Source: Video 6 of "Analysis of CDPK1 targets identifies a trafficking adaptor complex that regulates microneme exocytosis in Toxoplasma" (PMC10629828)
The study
The authors look for proteins phosphorylated through CDPK1 in this parasite and test what some of them, including an adaptor protein called HOOK, do in the trafficking and secretion of micronemes, the secretory organelles found near the parasite's apical end.

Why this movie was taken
It is a control for the HOOK depletion movies. The parasites carry the TIR1 ligase but no degron-tagged protein, so auxin (24 h) should deplete no tagged target. They are filmed live inside a vacuole in a host cell (human foreskin fibroblasts). CLAMP, an integral microneme protein, is tagged at its own gene with mNeonGreen; this one signal is shown in false colour, apparently dark purple for low and yellow to white for high. Zaprinast (500 µM), which raises calcium in the parasite, is added during the recording, at 30 s or 1 min (the paper gives both; which applies here is unsure). Single panel; printed clock 0 to 132 s; frame interval not stated. Scale bar 5 µm.

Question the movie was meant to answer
In auxin-treated control parasites, does the distribution of the CLAMP signal change after zaprinast, and if so how and when?

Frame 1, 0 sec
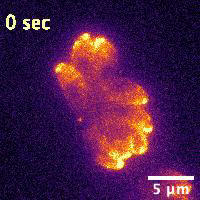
These are *Toxoplasma* tachyzoites sharing a vacuole inside a fibroblast, with their micronemes reported by CLAMP-mNeonGreen. Micronemes are small secretory vesicles that sit beneath the plasma membrane in the front part of the cell. Their contents serve motility, invasion and egress; CLAMP itself is a membrane protein needed for invasion in other work. Zaprinast inhibits phosphodiesterases, so cGMP rises, PKG is activated and calcium is released. Calcium then activates CDPK1, whose targets include HOOK, a candidate link between the vesicles and a microtubule motor. With no degron-tagged protein to lose, these parasites should keep HOOK, so the movie asks how an intact pathway redistributes micronemes when calcium rises.

The parasites look unstimulated, as expected before zaprinast. They lie with their apical ends outward, roughly a rosette, and CLAMP is graded within each cell: strongest at the outward tip, spread grainily through the apical region behind it, and weak toward the vacuole centre, where the basal ends should lie. Some micronemes therefore already sit at the apex while a larger reserve probably lies along the cell sides, though single vesicles are not resolved. Any apical shift must be judged against these pre-existing bright tips. A lone faint spot at the vacuole margin is unidentified.

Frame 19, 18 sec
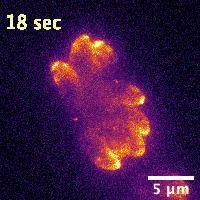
The parasites still hold their micronemes in the resting arrangement, as expected before either quoted time for zaprinast. Every cell keeps a CLAMP gradient, strongest at the apex and weak toward the base, and none draws its lateral signal into the tip.

What shifts is which part of each microneme population is in view. In the two neighbouring parasites at the end of the vacuole where the cells sit most apart, CLAMP changes within a few seconds from a bright tip with a filled apical region to an arch, with the tip joined to two flanks around a dimmer core. That fits micronemes lying beneath the membrane along the cell sides, as suggested earlier. The whole vacuole slides by about half a micrometre or less, so slight tilting or a focus change probably explains the arch better than vesicle transport. The tips fade too, but only about as much as the vacuole as a whole, which loses roughly a tenth of its signal in 18 s. An unstimulated vacuole filmed the same way fades equally, so this is bleaching rather than secretion. A real calcium response must therefore raise the tips against a steady fade, and in several cells.

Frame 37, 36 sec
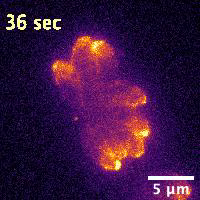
The parasites have probably just been stimulated, but their micronemes have not yet moved: most of the CLAMP reserve still lies along the apical sides. At 30 s the empty space around the vacuole brightens briefly, then settles by 36 s. A weaker lift at the same clock time occurs in an unstimulated companion movie, so it probably marks liquid being added rather than a parasite response, and it favours zaprinast at 30 s. Only a few seconds would then have passed for cGMP and calcium to rise and CDPK1 to act.

Three tips look bright at 36 s, one in the pair at the looser end and two along the crowded side. They mainly hold their level while the bodies behind them fade, and vehicle-stimulated parasites show nearly as much of this, so it is not yet evidence of gathering. The outlying parasite shows one sharp tip at 30 s and a broader one by 36 s, while the tip opposite weakens. Vesicles are unlikely to gather and disperse that fast, so small tilts or focus changes probably account for it. A calcium-driven shift should brighten tips and persist. No parasite leaves the vacuole.

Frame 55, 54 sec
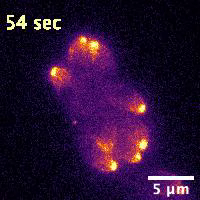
The parasites now move their CLAMP-labelled micronemes to the apex together, the response that calcium signalling should drive. By 48 s the tips of the outlying parasite and of one cell on the opposite side have brightened. By 54 s all seven visible apices hold a compact, bright cap that stands out more from the body than at 36 s. One patch of apical-region signal on the crowded side persists without a clear tip of its own, so that parasite may be slower or have its apex out of focus.

The tips gain signal while the vacuole as a whole keeps fading, which bleaching cannot produce, and cells pointing in different directions do so together, so tilting alone is a poor explanation. The dimming of flanks and bodies is less telling, because unstimulated parasites fade by about as much over the same seconds. Some refocusing may contribute, since the parasites also shift, by about 1 µm in places, perhaps as they begin to move. Micronemes probably travel along apical microtubules through HOOK and a motor downstream of CDPK1, as proposed elsewhere for HOOK and dynein (PMC10294612), though the movie shows only the redistribution. If zaprinast went in at 30 s, the response took about 20 s. CLAMP's retention at the tips shows gathering, and secretion is not resolved. No parasite has left.

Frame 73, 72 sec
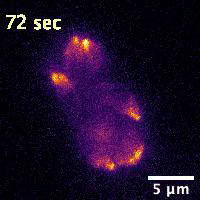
The parasites keep their micronemes at the apex but begin to shift against one another, probably as calcium also switches on motility. The outlying parasite makes the clearest move, and it rocks rather than travels: its tip pokes outward by nearly 1 µm relative to the pair beside it by 66 s, then swings back by about 1.4 µm toward the vacuole's middle by 72 s. The pair barely shifts on the return, so stage drift cannot explain it. The lingering lateral patch on the crowded side also slides about 1.5 µm toward the vacuole's middle and fades without a new tip appearing, as if that parasite turned or left the focal plane.

The CLAMP caps stay compact through 60 s, then dim and change shape: several become short streaks, and two neighbouring caps on the crowded side merge into an arc along the vacuole edge. Most of the dimming needs no secretion, because the tips fade together with the whole vacuole, little faster than unstimulated parasites bleach. The shape changes could come from fusion spreading CLAMP at the tips, but the unidentified marginal spot disappears too, so refocusing or tilting is as likely. The apical bias outlasts the 54 s peak, supporting a sustained response, and no parasite has left the vacuole.

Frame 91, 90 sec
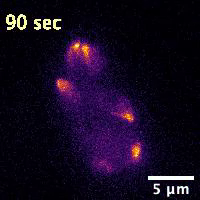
The parasites keep their micronemes biased toward the apex while repositioning inside the vacuole, probably as the calcium signal also engages motility. The outlying parasite's tip moves inward by nearly 1 µm, mostly by 78 s, and the tip opposite moves inward too, mostly by 84 s, so the two end about 1.5 µm closer. Uniform stage drift cannot produce that. The pair's tips also draw inward by about half a micrometre, so contraction of the parasites or of the vacuole around them is a possible alternative, and tilting could contribute.

At the crowded end, one CLAMP cap nearly vanishes by 78 s. The arc beside it shrinks steadily to a single compact spot by 90 s, leaving five clear tips. The cap disappears within seconds and no labelled cell outline appears, so a tip leaving focus is at least as likely as microneme fusion spreading or shedding CLAMP. The cell bodies look dimmer, but the vacuole has lost hardly more signal since 72 s than an unstimulated one does by bleaching, so no net release of CLAMP can be read from it. The remaining tips hold their signal better than the bodies, which keeps the apical bias strong. The pair still shows faint flanks behind bright tips, so some micronemes probably remain along the sides. No parasite has left.

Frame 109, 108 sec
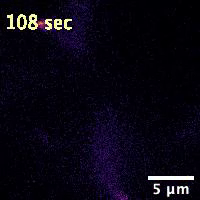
The parasites are egressing, the step that microneme discharge and motility prepare. By 96 s one parasite pushes its apex about 2 µm outward, leaving a narrow waist between a small CLAMP-positive tip and the body behind, as if squeezing through a tight opening in the vacuole or host membrane. A bright apex also lies about 3 µm outside the vacuole, and another appears farther off, of uncertain origin. By 102 s a parasite at the looser end has advanced its tip over 3 µm, with CLAMP drawn into an apical streak. By 108 s the vacuole's arrangement is gone, leaving faint elongated bodies and apical signal near the field's edges.

This supports reading the earlier shifts as motility. In other work, secreted PLP1 perforates the vacuole membrane, so some micronemes have probably fused by now. CLAMP still marks leading apices, so discharge is probably incomplete; the loss of signal mainly reflects parasites leaving the field or focus.

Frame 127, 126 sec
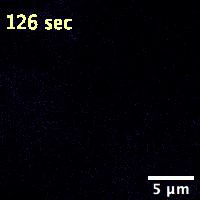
The parasites finish egress, and the vacuole's site is essentially empty of CLAMP by 120 s, about 24 s after the first one pushed outward. At 114 s one strong CLAMP focus remains at the field's edge, roughly 4 µm beyond the spot seen at 108 s. If it is the same parasite, it moved at about 0.7 µm/s, plausible for gliding, and it still held a concentrated, probably apical, CLAMP pool. The elongated parasite is reduced to a blur by 114 s, and only faint haze, perhaps cells out of focus, persists to 126 s.

A loss this abrupt and stepwise fits departure from the field or focal plane better than microneme secretion or bleaching. No bright CLAMP-labelled residue stays behind, though dim shed protein would be missed. For these controls, the informative sequence is therefore apical gathering at 48–54 s, repositioning, then egress from about 96 s. That order fits microneme mobilisation preceding exit, but the movie does not show that HOOK or CDPK1 caused it.

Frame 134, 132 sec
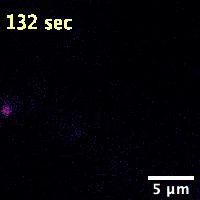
At least one egressed parasite is probably still moving some 6 µm from the emptied vacuole's nearest edge, with CLAMP concentrated in a small region, most likely its apex. At 126 s there was only haze; by 132 s a compact CLAMP focus about 1 µm across has appeared at the field's edge, little more than 1 µm from where an unassigned focus stood at 96 s. A separate faint patch, about 8 µm away on the old vacuole site, may be another cell out of focus. Gliding back into the field or rising into the focal plane could each explain the focus within 6 s, and a single appearance cannot separate them or tell which parasite it is. A spot of shed or residual CLAMP carried into view is also possible, since no cell outline is visible.

If it is an apex, the reappearance strengthens the view that the earlier darkness came from parasites leaving the field or focus, and that egressed cells keep a focal CLAMP pool, probably micronemes held for further gliding and invasion. The spot is dimmer than the caps at 54 s, but bleaching alone could account for that, since unstimulated parasites fade to about a quarter of their signal over the same time, so it does not measure how much was secreted.

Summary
*Toxoplasma* stores adhesins and perforins in micronemes, and calcium links their mobilisation to motility and escape. In other work, zaprinast raises cGMP, PKG triggers calcium release, and CDPK1 phosphorylates trafficking proteins including HOOK, which probably couples micronemes to a motor on apical microtubules. These parasites should retain HOOK. From 0 to 36 s they held CLAMP-labelled micronemes both at the apex and along the apical sides, with tips that fluctuated from cell to cell. By 48–54 s the micronemes had gathered into compact apical caps at all seven visible apices, which brightened while the vacuole as a whole kept fading. From 60 to 90 s the parasites rocked and shifted against one another, probably as motility switched on. The caps dimmed and changed shape, but overall signal fell little more than bleaching predicts. Egress showed from about 96 s, when one parasite pushed outward, and the vacuole site was essentially empty by 120 s. A compact CLAMP focus some 6 µm from the site at 132 s is probably an egressed parasite's apex. Secretion itself was not resolved.

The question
Yes: in these control parasites CLAMP shifts from an apical-plus-lateral distribution to concentrated apical caps. The change was under way by 48 s and clearest at 54 s, compared with 0 and 36 s; the bias persists to 90 s, before egress. A brief background rise at 30 s, seen at the same time in the DMSO companion movie, probably marks the addition, so the gathering follows zaprinast by about 20 s; the movie carries no explicit label of it. The vehicle-treated companion given zaprinast gathers CLAMP at the same clock time, and the DMSO one does not, so auxin probably leaves the response intact. Saturated tips, refocusing and bleaching limit how much lateral loss can be assigned to transport: signal through 90 s fades almost exactly as in unstimulated parasites. One vacuole cannot show dependence on CDPK1 or HOOK.

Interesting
1. The parasites stay in the vacuole for about 40 s after their micronemes gather, so docking, fusion or vacuole permeabilisation may limit exit. Gathering may also not be strictly needed: in the HOOK-depleted companion movie the parasites break out at about 102–108 s without forming such caps, and parasites lacking HOOK egress with only a partial defect elsewhere (PMC10294612). But the undepleted HOOK-tagged companion gathers weakly too, so single movies cannot settle it. I am confident of the order here, less of the cause. Imaging calcium, CLAMP and a vacuole-lumen marker together would test this, including in PLP1 mutants.

2. One exiting parasite narrows to a waist at 96 s, behind a CLAMP-positive tip. It could be squeezing through a small opening in the vacuole or host membrane. Confidence is moderate, since no membrane is labelled. Membrane markers and fast volumetric imaging would show where the constriction lies.

3. CLAMP remains focal in probable egressed parasites at 108, 114 and 132 s. They may keep a microneme reserve for invasion, or CLAMP may stay at the apical surface after fusion. Confidence is low to moderate, given focus and identity uncertainty. Surface-versus-internal CLAMP labelling, with a soluble microneme cargo, could separate these.

